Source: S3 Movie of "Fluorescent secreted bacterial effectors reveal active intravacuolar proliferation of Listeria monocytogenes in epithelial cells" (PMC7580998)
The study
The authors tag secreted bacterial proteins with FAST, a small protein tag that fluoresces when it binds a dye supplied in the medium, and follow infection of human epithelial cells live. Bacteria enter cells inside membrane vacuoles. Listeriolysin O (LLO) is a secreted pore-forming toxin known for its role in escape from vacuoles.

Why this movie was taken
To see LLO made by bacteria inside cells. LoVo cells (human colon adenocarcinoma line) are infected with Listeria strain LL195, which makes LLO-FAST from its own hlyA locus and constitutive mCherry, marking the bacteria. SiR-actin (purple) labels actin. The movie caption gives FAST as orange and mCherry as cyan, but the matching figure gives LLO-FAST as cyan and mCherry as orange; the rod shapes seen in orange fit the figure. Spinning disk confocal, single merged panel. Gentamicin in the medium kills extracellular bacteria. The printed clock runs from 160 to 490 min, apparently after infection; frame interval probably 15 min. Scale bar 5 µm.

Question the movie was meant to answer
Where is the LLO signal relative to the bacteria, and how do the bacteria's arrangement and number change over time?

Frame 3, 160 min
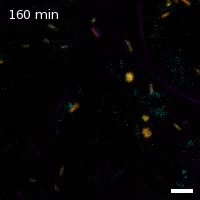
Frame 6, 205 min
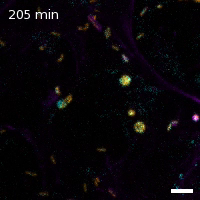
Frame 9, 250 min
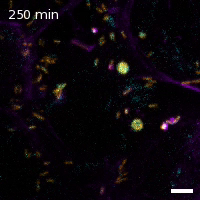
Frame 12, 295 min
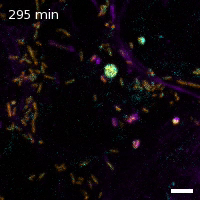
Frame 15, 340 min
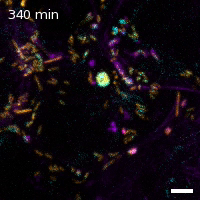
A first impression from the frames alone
Two neighbouring replicative vacuoles open about 150 min apart, and the later one carries more toxin. Seen: both bodies are about 1.6-1.8 µm at 160 min and gain LLO-FAST. One is replaced by a rod cluster at 265-280 min. The other stays sealed, reaches about 3.5 µm with stronger LLO-FAST, and opens at 415-430 min. Established: LLO is a pore-forming toxin involved in vacuole escape. Inference: the amount of LLO alone does not set when the membrane fails. Low LLO activity (pH, redox), membrane repair or different membrane composition could delay it. These vacuoles are also rich in LLO and grow, unlike the low-LLO, slow-growing retained vacuoles described in macrophages.

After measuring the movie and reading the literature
Toxin-rich Listeria vacuole outlasts its neighbour; already published
Two bacteria-filled vacuoles in one part of the field burst about two and a half hours apart, and the one holding more pore-forming toxin lasted longer; the source paper shows these two vacuoles and plots, for 21 vacuoles, that toxin level does not predict how long a vacuole lasts.

The finding is real, but the source paper already reports it for these same two vacuoles, and the cause of the delay is untested.

Listeria usually leaves its entry vacuole within minutes, helped by the pore-forming toxin LLO. Some bacteria in this movie stay enclosed for hours and multiply into tight round packets. The first reader noted that two packets open about 150 minutes apart and that the later one carries more toxin.

The observation holds for one pair. At 265 min the bodies are the same size (2.84 and 2.81 µm). The upper one has more LLO-FAST in 8 of 8 frames before the lower one opens, ending at 101 against 78 in a matched disc. Divided by the bacterial mCherry signal the gap is smaller, 0.58 against 0.48, and nearly closed at 250 min. By 280 min the lower body is a cluster of rods with actin. Its mCherry peak falls from 147 to 61, while two intact controls do not fall. The upper body grows to 3.5-3.7 µm, with half its pixels clipped in green, and opens between 415 and 430 min.

A third small body beside the lower one is gone at 235 min, probably opened. At 220 min it held about as much toxin signal as the lower body, so toxin level does not rank the three.

Staggered opening recurs in 1 of 2 other movies opened: in S5 two adjacent vacuoles open at 225-230 and 310-315 min. No other movie opened has a pair with a toxin channel.

The modest reading, that toxin abundance alone did not time opening here, is supported by one pair. That the later vacuole ends with more signal is partly expected from time and bacterial number. pH, redox, repair and membrane composition were not measured per vacuole. These vacuoles are neutral as a class (LysoTracker 0 of 17), which does not explain a difference between two of them. Against a strong version, toxin-overproducing prfA* bacteria escape earlier.

The paper contains the result. Figure 4A shows both vacuoles with a separate LLO-FAST row, and the text gives rupture at 4 h 25 min and 7 h. Supplementary figure 7 finds lifetime correlated with neither mean nor maximal LLO-FAST in 21 vacuoles. The contrast with slow-growing, low-LLO macrophage vacuoles is also drawn there and is described in two other papers I opened.

What sets the moment of opening remains unknown. Only the frame-matched comparison adds to print, and it is a detail, so I score this low.

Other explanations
1. Common size at opening: V2 opened at 2.81 µm, V1 at 3.5-3.7 µm, V3 (inferred) at 1.8 µm. 0 of 2 clear events support it; unlikely (~10%).
2. Common LLO level at opening: 73 v >=126, against it; n=2.
3. Different LLO activity (pH, redox), membrane repair or composition: untested (~40% as a contributor). As a class these vacuoles are neutral (LysoTracker 0/17), which cannot explain a difference between two of them. The authors mention leakage and membrane repair for FAST fluctuations.
4. Phospholipases: untested.
5. Display or depth artefact: clipping only understates V1 and the order survives the lookup range; depth differences could still change a 1.3-fold gap (~15%).
6. FAST includes luminal toxin and possibly toxin still in bacteria, so it is not active membrane pores; not separable.
7. V2 drifted out of focus: rejected; rods with actin replace it and the authors mark rupture.

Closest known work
PMC7580998 (source, opened): same movie, same two vacuoles, same conclusion with n=21. Left as new: only the matched-time comparison (V1 above V2 in 8 of 8 frames), a detail. PMC5962784 (opened): review; macrophage SLAPs come from low-LLO bacteria in a slow or non-replicating state; other cell type. PMC8746789 (opened): PrfA inhibition gives rapid growth in spacious macrophage vacuoles, cites eSLAPs; low virulence expression, bacteria cleared. Leads, abstract only: PMC5708623 (LisCVs), PMC9973280 (InlB, Rab7 and early escape).

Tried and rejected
The automatic tracker slipped off centre and lost V3, so hand-seeded positions were used; one script crashed. In my earlier draft the V2 before/after disc (31 to 12) was centred on the post-opening position; replaced by the moving-disc test with controls. That test failed for V3. I also dropped a claim that S4 shows late opening with little toxin, because display scaling differs between movies; and a claim that toxin rises in order of opening over three bodies, because V3 and V2 were equal at 220 min. S1 and S2 movies not opened (SP-FAST, not LLO-FAST).

